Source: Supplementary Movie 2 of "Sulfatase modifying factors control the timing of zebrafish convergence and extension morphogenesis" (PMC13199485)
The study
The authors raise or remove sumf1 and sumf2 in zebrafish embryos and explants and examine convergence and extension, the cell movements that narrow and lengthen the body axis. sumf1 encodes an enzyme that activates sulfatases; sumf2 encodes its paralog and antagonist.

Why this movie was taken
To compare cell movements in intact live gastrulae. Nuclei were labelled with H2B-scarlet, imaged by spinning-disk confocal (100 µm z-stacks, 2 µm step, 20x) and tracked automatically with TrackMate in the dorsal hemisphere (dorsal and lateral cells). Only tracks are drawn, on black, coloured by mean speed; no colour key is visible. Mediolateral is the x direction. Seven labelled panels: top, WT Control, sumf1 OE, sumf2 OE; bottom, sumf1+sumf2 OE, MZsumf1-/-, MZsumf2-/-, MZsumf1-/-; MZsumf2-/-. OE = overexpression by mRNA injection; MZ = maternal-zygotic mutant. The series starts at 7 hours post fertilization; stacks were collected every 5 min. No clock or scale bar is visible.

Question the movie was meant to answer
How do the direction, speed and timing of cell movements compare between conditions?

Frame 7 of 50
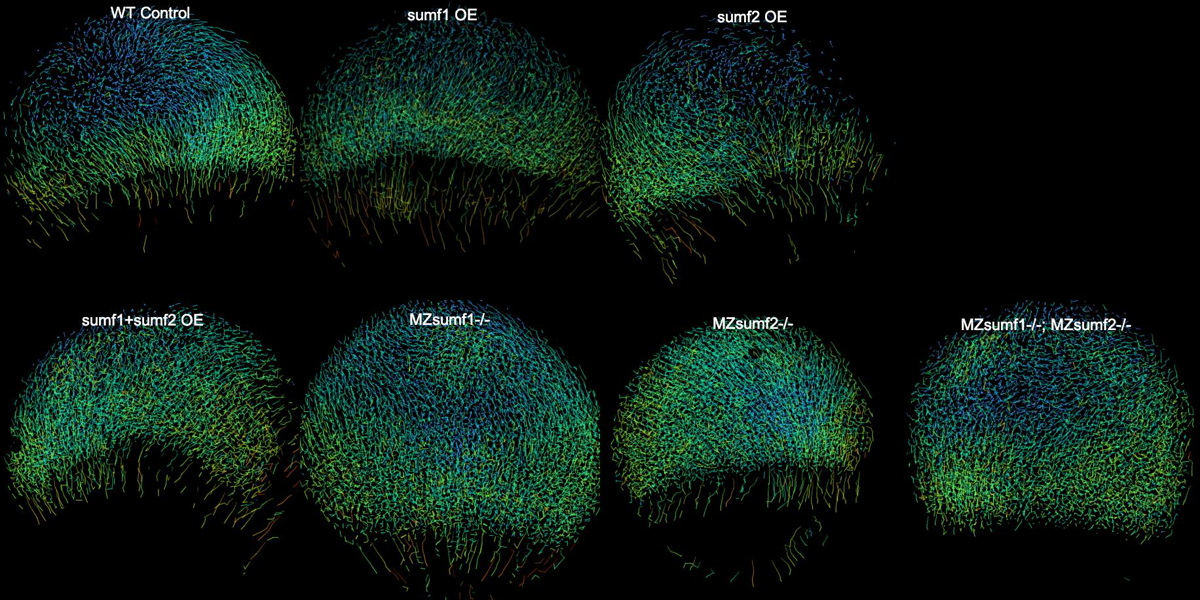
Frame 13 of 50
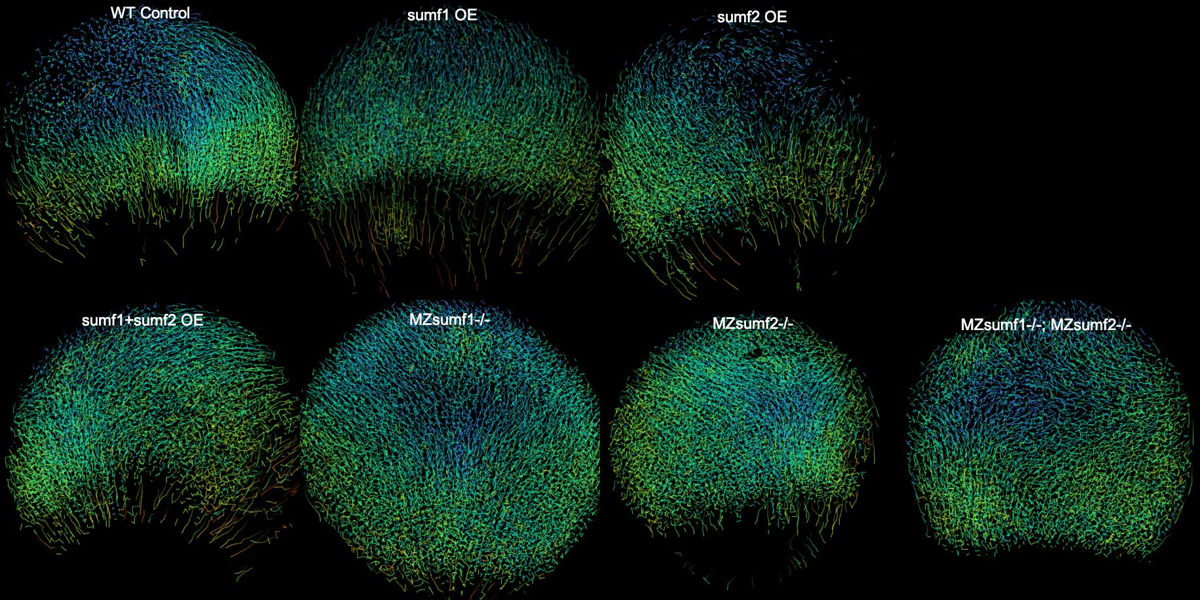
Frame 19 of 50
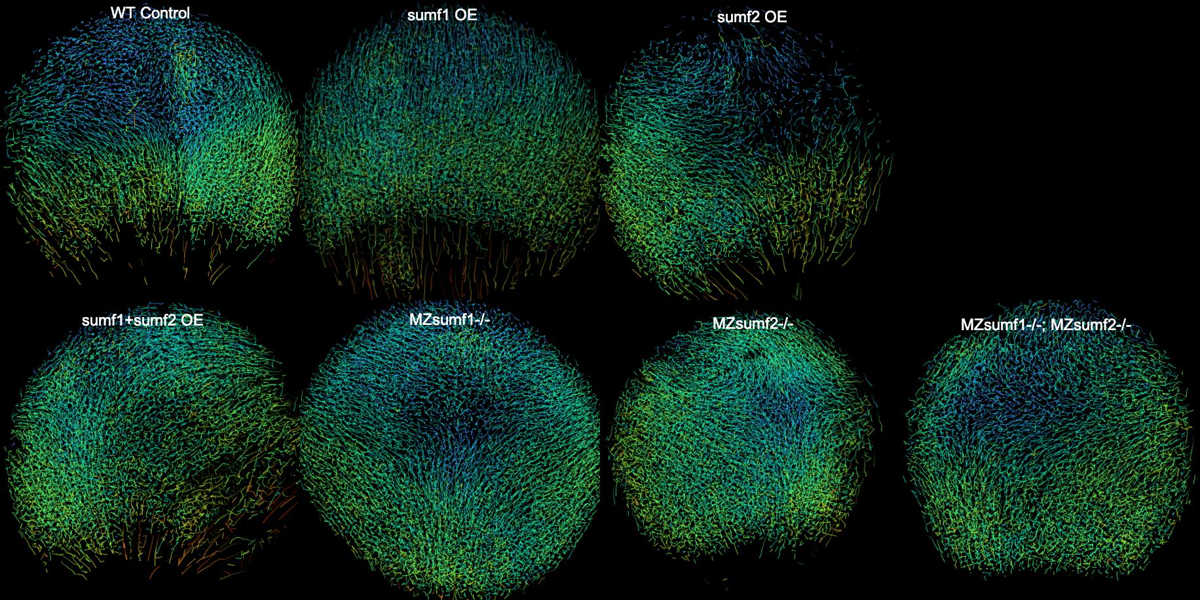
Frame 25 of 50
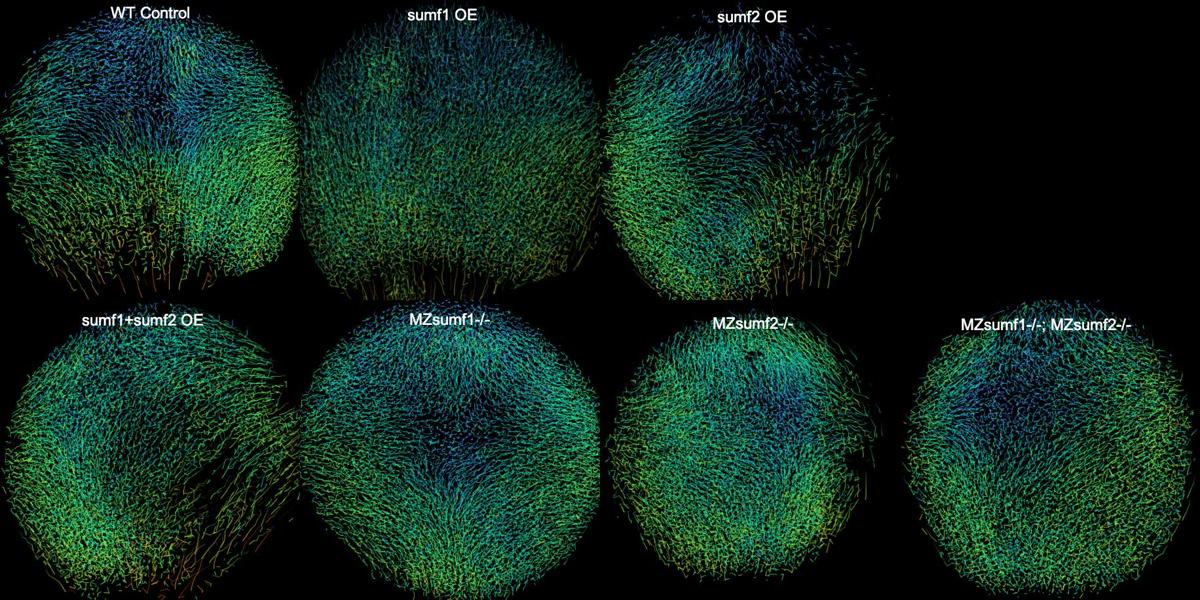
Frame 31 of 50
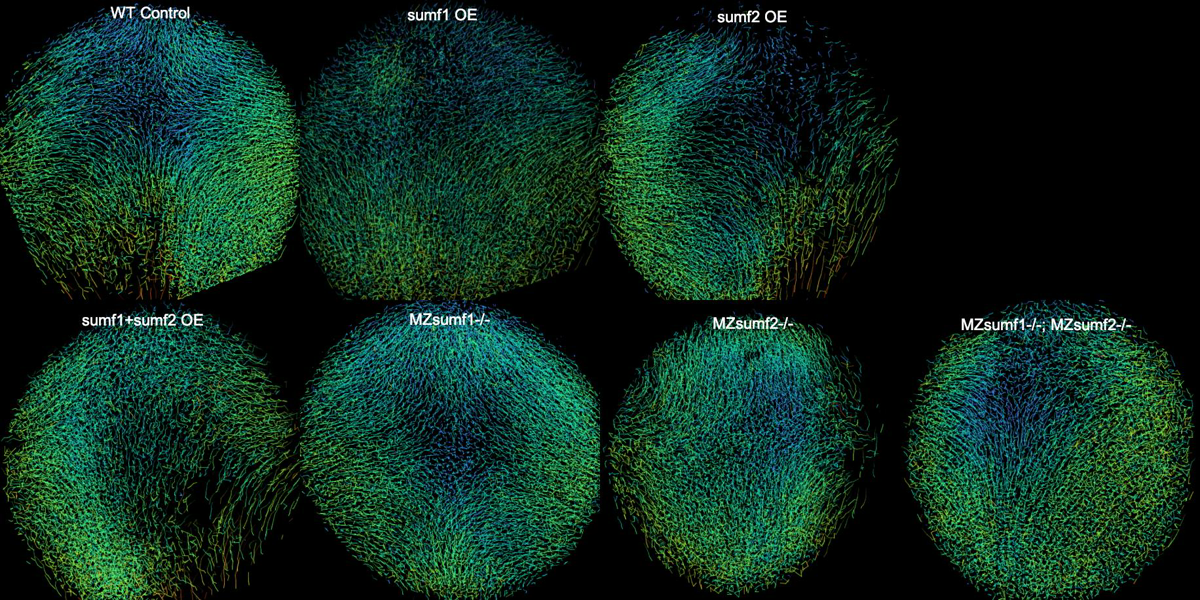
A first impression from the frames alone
Double mutant turns inward early like MZsumf1-/-, not late like MZsumf2-/-. Seen: both flanks of the double mutant and MZsumf1-/- move inward before frame 20, while MZsumf2-/- flanks do so only near frames 29-32. Background: Sumf2 antagonizes Sumf1. Inference: this is the order expected if the sumf2 loss delay requires Sumf1, so sumf1 is epistatic and excess sulfatase activation delays convergence. One embryo each, unequal starting stage and tilt limit this; early onsets also lie within control variation according to the notes.

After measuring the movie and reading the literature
Double mutant timing already reported; movie evidence weak
The paper already reports that zebrafish embryos lacking both sumf1 and sumf2 begin moving cells toward the midline early, as embryos lacking sumf1 alone do; in this movie, with one embryo of each kind, the claimed order appears only partly and depends on how onset is measured.

The main test goes against the claim as read from this movie. With one embryo per genotype, signed cell flow does not place the double mutant with MZsumf1-/-, nor MZsumf2-/- late.

In zebrafish, lateral cells turn toward the dorsal midline at about 8 hpf. I followed advancing track heads by cross-correlation, which recovered synthetic shifts and, in Movie 4, an early MZsulf1-/- and a slow, late sulf1-overexpressing embryo. Both flanks exceed 0.6 px/frame inward from frame 9 in MZsumf1-/-, 9 in MZsumf2-/-, 16 in the double mutant and 17 in WT; 4 of 4 pass 'before frame 20'. The mediolateral compression gradient reaches half-plateau at frames 10, 4, 19 and 19 respectively. MZsumf2-/- starts inward, dips around frames 25-28, and recovers; the reader's onset at 29-32 is that recovery.

Part of the impression is real. Drawn tracks lie mediolaterally in both flanks from frame 18 in MZsumf1-/-, 26 in the double mutant and WT, and only 44 in MZsumf2-/-. MZsumf2-/- is last, but the double mutant matches WT.

Staging limits any reading. MZsumf1-/- starts with a more vegetal margin, and after rough margin alignment neither it nor the double mutant leads WT; tilt confounds this too. Two WT embryos agree on half-plateau (19 and 19) but differ by 10 frames on absolute thresholds. An earlier value of 10 for the second WT came from a wrong crop and is withdrawn. Rotation in the MZsumf2-/- panel swings strongly between frames 6 and 18, so embryo motion is a likely contributor, by inference.

The biology rests on the paper's replicates. Double mutant explants (n=71) start early like MZsumf1-/- explants (n=58), not late like MZsumf2-/- (n=72), and six double mutant embryos show early displacement. The text states that sumf1 is epistatic to sumf2; the embryo data were added at a reviewer's request. Limits: MZsumf1-/- embryos (n=9) only trended early, traces scatter, and backgrounds differ. Heparan sulfate was profiled in single mutants only: D2S6 moves in opposite directions, but D0S6 rises in both. Excess sulfatase activity as the cause is therefore not tested in these embryos.

Verdict: order partly visible in track orientation, not in signed motion; epistasis plausible (about 75%) from published replicates and fully stated in the source. Nothing is left as new except a pause in one MZsumf2-/- embryo, absent from the pooled curve.

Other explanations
(a) Stage offset and tilt: MZsumf1-/- starts with its margin more vegetal, and its earliness versus WT disappears on rough margin alignment. About 55% as main cause of its earliness in this movie; cannot be separated from tilt. Against: the authors staged their data by second somite.
(b) Embryo motion or regional flow change in MZsumf2-/-: the in-plane rotation measure goes from +1.36 (about frame 6) to -1.03 and -1.61 (about frames 12, 18), the largest swing of the 8 panels listed, then about 0; the gradient dips afterwards. About 60% for the apparent late onset. Against: a rigid in-plane roll cannot change the per-row gradient, and curl also occurs in normal gastrulae (PMC8481280).
(c) Embryo-to-embryo variation: two WT embryos differ by 10 frames on absolute thresholds but 0 on half-plateau and about 4 on orientation. Not excluded.
(d) Epistasis truly visible in this movie: about 15%.

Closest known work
Nearest: PMC13199485 (source, opened): same genotypes, same order, same epistasis conclusion with replicates; nothing of the finding is left as new. PMC8481280 (passages opened): convergence strain and rotation maps of zebrafish gastrulae; no sumf genes. PMC9203071 (passages opened): sumf1-/- fish from sumf1-/- parents are viable without detectable sulfatase activity; the passages returned gave no sumf2 or gastrulation timing. PMC7250581 (search abstract only, not opened): Nodal and PCP in convergence and extension.

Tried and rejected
'Inward before frame 20' as discriminator: 4 of 4 embryos pass. MZsumf2-/- first onset at 29-32: rejected by flow, although its tracks do re-orient after that. In-plane rotation as the cause of the gradient order: the per-row gradient, immune to it, gave similar order in four bands. My own earlier claim that the two WT controls differ by 9 frames in half-plateau onset: withdrawn, wrong crop. Automatic explant roundness for Movie 1 was not attempted because neighbours touch; by eye only. Half-plateau onset is itself threshold dependent: Movie 4 WT gives 19 or 7, and sumf1 OE bootstraps from 4 to 25.

